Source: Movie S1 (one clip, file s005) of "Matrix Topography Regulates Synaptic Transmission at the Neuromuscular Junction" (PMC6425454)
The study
The authors grow mouse myotubes, from primary or C2C12 myoblasts, on Matrigel-coated poly(urethane acrylate) substrates that are flat or have grooves 200 or 1600 nm wide. Mouse neural stem cells are plated on top as neurospheres and differentiated in coculture. The authors ask how substrate topography affects the neuron-muscle interface.

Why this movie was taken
It belongs to the functional tests, in which glutamate (excitatory neurotransmitter) or curare (acetylcholine receptor blocker) is added during recording and displacement of myotube edges is tracked. Control myotubes without neural stem cells were filmed too. The clip is unlabelled: cell source, substrate, drug and presence of neural cells are unsure; the variously oriented myotubes would suit the flat substrate. Single transmitted-light view, no fluorescent markers. Methods give 30 fps acquisition; no clock or scale bar is printed, and the moment of any drug addition is not marked.

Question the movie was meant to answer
Do the myotubes move or contract, where, and does any movement change during the recording?

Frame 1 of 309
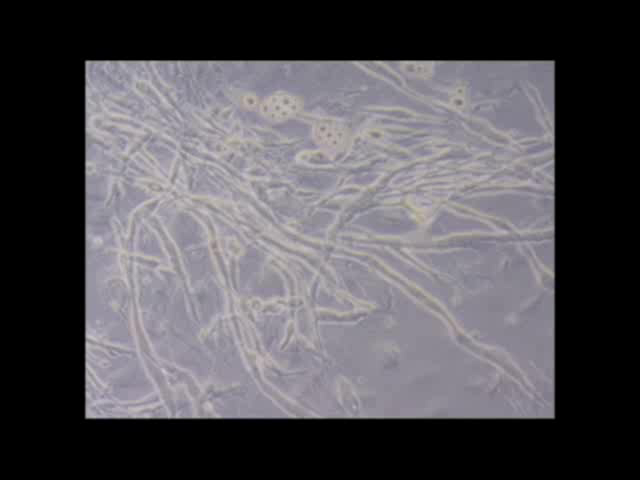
These are skeletal myotubes, long multinucleate cells made when myoblasts align and fuse, and they dominate this culture as elongated, phase-bright-edged tubes. In a mature myotube, acetylcholine released by a motor axon opens receptors in the membrane. The resulting depolarization drives calcium release from the sarcoplasmic reticulum, and the sarcomeres shorten. Myotubes can also twitch spontaneously without nerve. Glutamate should act mainly by exciting neurons that then release acetylcholine, while curare blocks the muscle receptors, so a change in movement after either drug would test whether neural input is driving contraction.

Here the myotubes have fused extensively and formed a branching, overlapping network. Several converge on a junction in the close-up, where shortening of one cell would probably tug its neighbours. Their varied directions suggest little guidance from the substrate, consistent with a flat surface. The flattened-looking, rounded bodies with several dark spots above the network could be multinucleate muscle sacs or clustered cells; without markers I cannot identify them as neural. No axons can be identified with confidence either. The myotubes look intact and attached, but one frame cannot show whether they are contracting; shifts of their edges against the stationary background will tell.

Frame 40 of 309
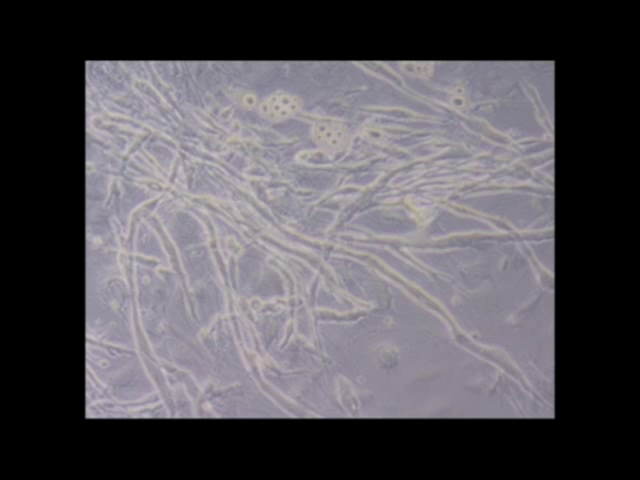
The myotubes are mechanically quiet over this interval. At the junction where several converge, the arching cells and the short crosswise one keep their spacing and curvature, and no edge shifts together with its neighbours as it would if one cell shortened and pulled on the rest. Edges look crisper than at the start, but that is image quality, not shortening. If the clip plays at the acquisition rate, this covers only about 1.3 seconds, so the muscle could be resting between contractions, and a brief twitch could fall between the sampled moments. Quiescence here could mean little spontaneous activity, no effective neural drive, immature sarcomeres, or receptor block; the frames cannot separate these.

The spotted bodies now look more like clusters of rounded cells than the muscle sacs I suggested, because nearby single bodies show the same bright rim around one dark centre. Their identity remains unknown, and they too stay in place.

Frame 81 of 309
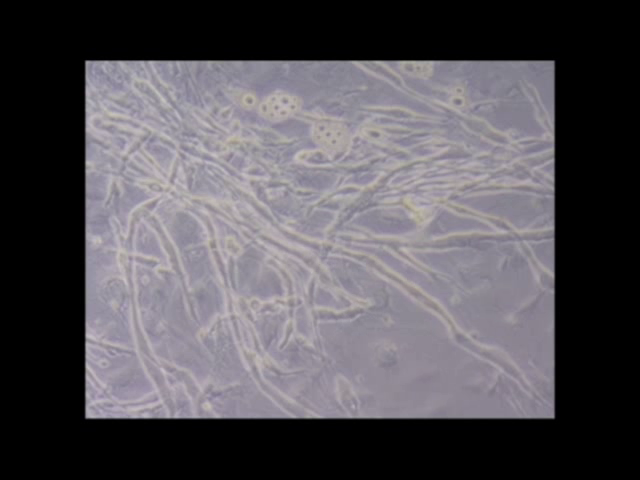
The myotubes still show no resolvable contraction. The long cells running through the junction keep their course and spacing, the arched cells below it keep their curvature, and the short crosswise cell keeps its length and the position of its tip. The slight differences in edge brightness and sharpness come without any directed displacement, so they fit focus or image-quality variation better than sarcomere shortening.

The cells also show no sustained shortening, which argues against a strong, lasting contracture in this interval. It does not exclude brief or very small twitches. If playback matches acquisition, only about 2.7 seconds have passed since the start, so slow spontaneous activity could still have a longer gap between beats. The network is probably at rest, but without a marked drug addition this quiet period cannot be called either a pre-stimulus baseline or an effect of receptor block.

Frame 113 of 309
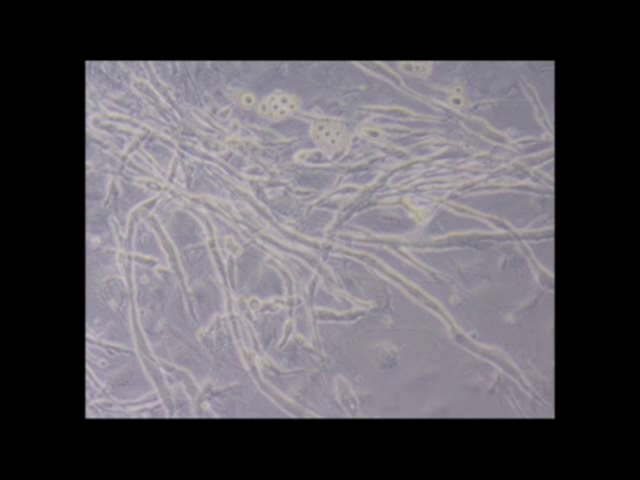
The myotubes remain at rest, with no shortening that I can resolve. The long cells leaving the junction keep their course, and the short crosswise cell beside it keeps its length and tip position. The arched cells next to them do not straighten or bend further. The spotted clusters shift very slightly, but the whole culture, including loose debris, drifts with them in the same direction, so this is slow movement of the dish or stage and not muscle pulling on them.

If playback matches acquisition, about 3.7 seconds have now passed. Continued stillness makes vigorous, rapidly repeated beating of this network less likely, though isolated, weak or nearly isometric contractions could still be missed: a myotube well anchored at both ends can develop tension with little edge movement, and the picture renews only about five times a second. Quiet edges therefore do not prove that the membrane or calcium release is silent, and the cause of the quiet remains open.

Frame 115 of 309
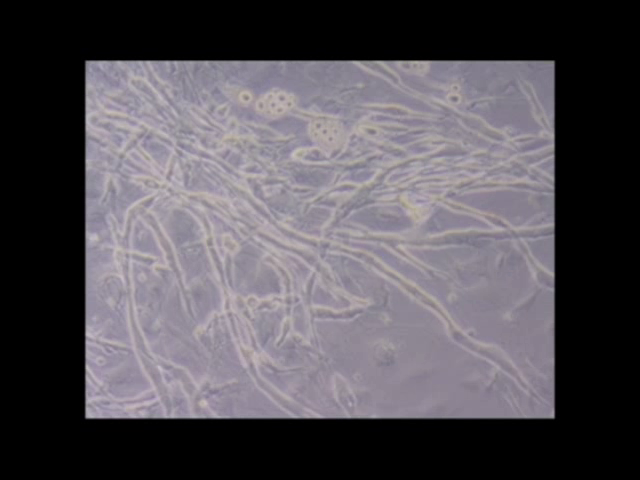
The myotubes show no resolvable contraction here. The whole culture shifts abruptly in one direction: the long cells, the spotted clusters and the isolated round body on nearly bare substrate all move the same way by a similar small amount. A shortening myotube would instead draw its attached neighbours toward it and leave unconnected cells in place. Relative to one another, the junction cells, the hooked cell under the cluster and the short crosswise cell keep their spacing and curvature.

The field also dims by about 1.5% in the same step. If playback matches acquisition, the step took at most about 0.2 seconds, because the picture renews only about five times a second. A twitch could start that fast, but the shared direction fits movement of the dish or stage much better, and the dimming suggests something entered the light path or disturbed the fluid. Adding a drug by pipette would do both, but that is a guess and nothing marks it. A join between two recordings is also possible. Any later movement should be judged relative to neighbouring cells, and a small local twitch could be hidden within this shift.

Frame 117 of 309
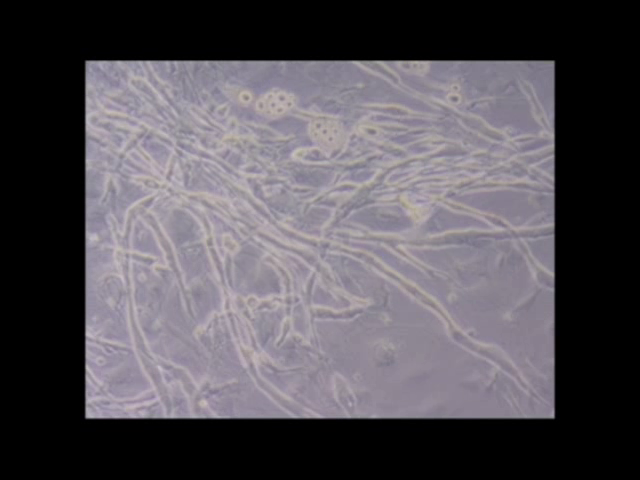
The myotubes cannot be judged anew here, because these frames repeat the picture that arrived with the common shift. The long cell crossing the sparse area has the same course, the small rounded bleb on its side sits beside the same narrow, dark stretch, and its wider part beyond is unchanged. This shows that the displaced view is held, but not that the muscle stayed still between the two frames.

The lack of rebound therefore says nothing about a twitch. Known skeletal muscle twitches can start within tens of milliseconds, so a fast one could begin and go unrecorded at about five pictures a second. The better evidence against contraction remains the shift itself, which moved connected and unconnected cells alike and still favours a movement of the dish or stage.

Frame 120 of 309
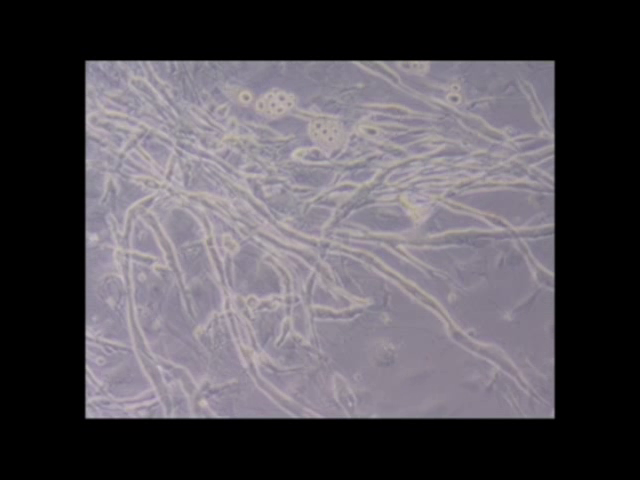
The myotubes remain at rest in the first new picture after the shift, with no shortening I can resolve. Along the long cell crossing the sparse area, the narrow dark stretch, side bleb and wider part beyond keep their spacing from each other and from the isolated round body. A contraction there should draw these landmarks together or bend the cell against that unattached reference. The field goes on darkening, most strongly across a band that includes the sparse area, as if a shadow were passing over the dish. The softened look of the round body probably belongs to that change and not to a cell response.

If playback matches acquisition, under 0.2 seconds have passed since the whole-field shift. Calcium release and a twitch can begin within tens of milliseconds of excitation, so the shift did not visibly trigger a prompt contraction. Shift and moving shade together make handling of the dish or fluid more likely. If a drug was added, which is only a guess, it would probably still be mixing and diffusing to the cells. This stillness therefore says nothing yet about a response to glutamate or curare.

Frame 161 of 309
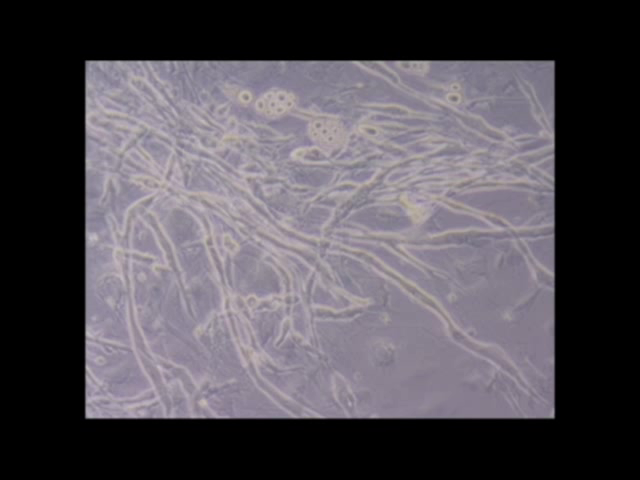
The myotubes stay at rest, with no shortening I can resolve. The long cell crossing the sparse area keeps its narrow stretch, side bleb and wider part at the same spacing from the isolated round body. The cell running across above it and the branched cell crossing that one also keep their meeting point. The edges sharpen without moving, so this is image quality and not a change in the muscle. The dimming that followed the shift has levelled off at about 4% and persists.

If playback matches acquisition, about 1.4 seconds have passed here and 1.5 since the whole-field shift. No lasting contracture or vigorous repeated beating has appeared in that time. This makes an immediate mechanical response to the shift unlikely, but it does not exclude a slower one: if a drug was added, it would need time to mix, reach the cells and act through neurons. A brief twitch between pictures, or tension without movement in well-anchored cells, could still be missed. Without a known drug, arrival time or neural partner, the quiet may reflect weak excitation, immature sarcomeres or receptor block.

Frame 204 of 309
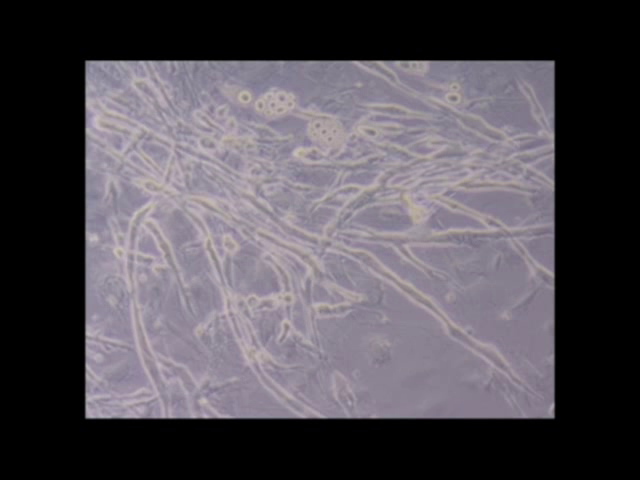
The myotube network now contracts, and the movement spreads through most of it. It appears first among the crowded myotubes around the pale triangular body and along the strand leaving it. The converging bundle and the arched cells follow over the next few tenths of a second. Ends move toward the network from opposite sides: the bundle's pointed tip pulls back, the blunt upper end of the inner arched cell shortens downward and thickens, the outer arch swings inward, and one upper strand loses its far end. The small cell under the bundle tip shortens by roughly a quarter, the last part slightly later. The long cell crossing the sparse area straightens a little. The spotted clusters and most debris move far less, so neither a dish shift nor refocusing explains this.

If playback matches acquisition, most of the movement takes about 0.8 seconds and begins 1.6 seconds after the whole-field shift, then slows without visible relaxation. That suggests sustained or summed calcium release and not a single twitch, with passive cells probably dragged along. The spread could reflect mechanical pull or successive activation. Glutamate acting through neurons would fit and curare would not be expected to cause it, but spontaneous or mechanical activation could look the same.

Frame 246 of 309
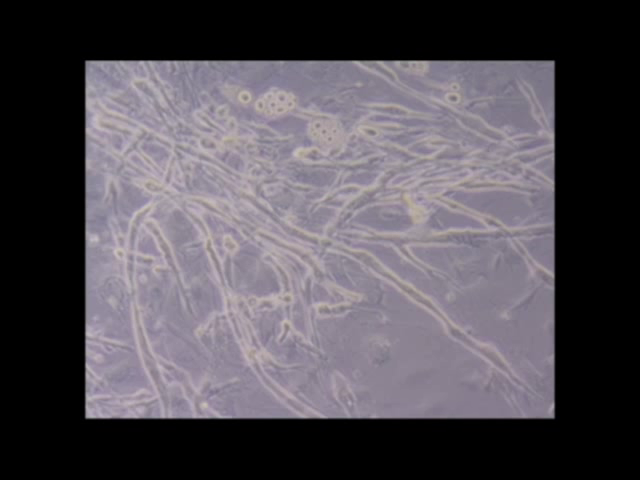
The contracted network holds its new shape and does not visibly relax while the recording still renews. The blunt end of the inner arched cell stays thick, the pointed tip does not slide back out, and the arched cells settle only slightly further. The small cell under the bundle tip draws in a little more at its free end, so shortening or retraction outlasts the main movement.

If playback matches acquisition, the fast phase ended about a second before the last clearly new picture, near frame 216. In cultured myotubes a single twitch usually relaxes in well under a second, so a twitch alone becomes less likely. Maintained shortening would probably need calcium to stay high, through repeated firing or continued receptor activation. Cells could also have torn free of weak adhesions and stayed short without active tension; the rapid, coordinated onset in many cells argues that contraction at least started it. For the rest of the interval the picture hardly changes at all, even in its fine grain, so it is probably a held still. That later stillness says nothing about whether the muscle relaxed.

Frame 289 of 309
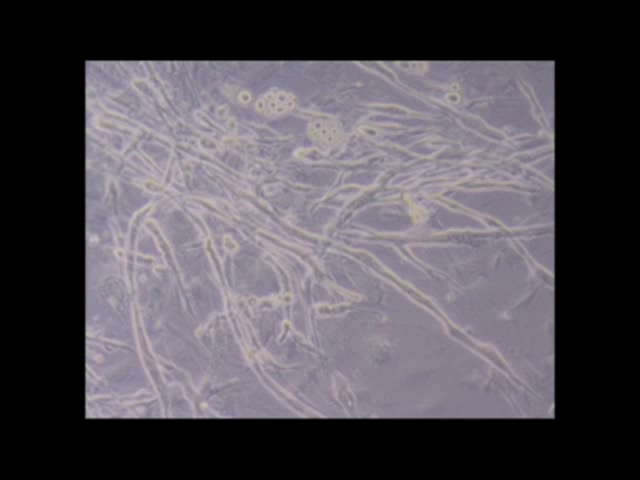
The myotubes cannot be followed in this interval, because the recording no longer delivers new pictures. The arched cells, the bundle tip and the long cell crossing the sparse area all sit exactly where they were, without even the small drift and flicker seen when the muscle was at rest earlier. A living culture under the same camera should show those, so this is probably a held still.

The lack of relaxation here is therefore not a sign of sustained calcium, of slipping or of a new resting position. The evidence for maintained shortening stays limited to the roughly one second after the fast movement, assuming playback matches acquisition. The earlier contraction remains well supported by its speed and its spread through many cells, but how long it lasted is unknown. It still cannot be assigned to glutamate, curare or nerve input.

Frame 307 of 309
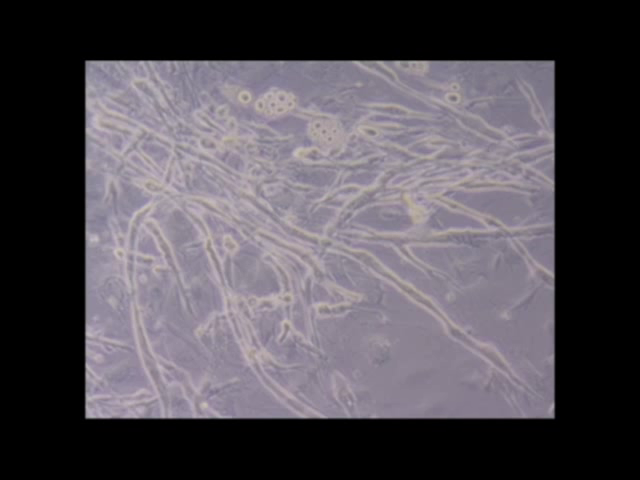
The myotubes give no further information at the end of the clip. The closing frames exactly repeat ones shown two seconds earlier, which no living culture under a live camera could do, so the ending is held or looped footage. The shortened small cell, the thickened arched cell and the straightened long cell are simply the last shapes recorded.

Across the live part of the recording, the myotubes rest for over five seconds, pass through one common shift with dimming, probably from handling of the dish, and about 1.6 seconds later shorten together over roughly 0.8 seconds, if playback matches acquisition. They stay short for about another second, after which their fate is unrecorded. A prolonged contraction, or a contraction that tore weak adhesions, fits this best; repeated beating was not seen, though brief twitches could have been missed. The order of handling then contraction would suit an added excitatory drug, and would not suit curare. Without a marked drug addition, identified neurons or a matched muscle-only control, neither the quiet nor the contraction can be assigned to receptor block, glutamate or nerve input.

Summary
Myotubes are fused muscle cells that shorten when excitation releases calcium and drives their sarcomeres. Acetylcholine from a motor axon can trigger this, but myotubes can also fire spontaneously. Assuming 30 fps playback, this network stays quiet until about 3.7 s (frame 113), apart from a slow drift of the whole field. By frame 115 (3.8 s) the whole culture shifts together and the field begins to dim, by about 4% within the next half second, probably because the dish was handled. No prompt contraction follows, and the cells are still quiet at frame 161 (5.3 s).

From frame 162 (5.4 s) the network contracts. Movement appears first in the crowded myotubes around the pale triangular body, then in the converging bundle and the arched cells, and has mostly finished by frame 186 (6.2 s). Ends move inward from opposite sides while debris and the spotted bodies move little, so refocusing and dish movement do not explain it. No relaxation appears in the next second. After about frame 216 (7.2 s) the picture stops renewing, and the last frames exactly repeat earlier ones, so the rest of the clip shows a held image and not a held contraction.

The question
The movie answers this largely. The myotubes do move: many shorten together in the bundle, the arched cells and the crowded network with its outgoing strands, and the long cell crossing the sparse area straightens slightly. Movement changes from quiet (frames 1 to 113), through a whole-field shift (frame 115) and further quiet (to frame 161), to one rapid, widespread contraction (frames 162 to 186), with a small cell still drawing in until about frame 216. I saw no repeated beating, though the picture renews only about five times a second, so brief twitches could be missed. Whether the muscle later relaxed is not recorded. Active shortening is the best reading of the onset; some ends may also have torn free. The order of handling then contraction would suit an excitatory drug, but no addition or neuron is identified, so the cause remains unknown. In other work, curare reduced spontaneous twitching only where motor neurons were present, while muscle alone also twitched (PMC4605379), so a contraction by itself does not show nerve input.

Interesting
1. The small cell under the bundle's tip shortens by roughly a quarter, partly after the main contraction, and leaves a faint thin line beyond its blunt tip (frames 204 and 216). This could be a retraction fibre or substrate trace, suggesting that tension broke a weak adhesion. Confidence is low to moderate. Faster, longer recording with paxillin or membrane labelling, and a test of whether myosin inhibition prevents it, would help.

2. The contraction reaches the arched cells a few tenths of a second after the network around the triangular body. It could spread by mechanical pull, by successive activation, or by a drug arriving from one side. Free ends move most, while long spanning cells mainly straighten, perhaps because anchored cells develop tension with little shortening. Confidence is moderate for the order and low for the cause. Calcium imaging combined with traction force microscopy would separate these.

3. The spots in the bodies above the network look like dark dots up to the whole-field shift and like bright-rimmed rings by frame 161. Refractile contents can do this as focus or lighting changes, so vacuoles or lipid droplets are as plausible as clustered cells, and adipocyte-like or stressed cells are possible. Confidence is low. A focus series with nuclear, lipid and neuronal stains would identify them.

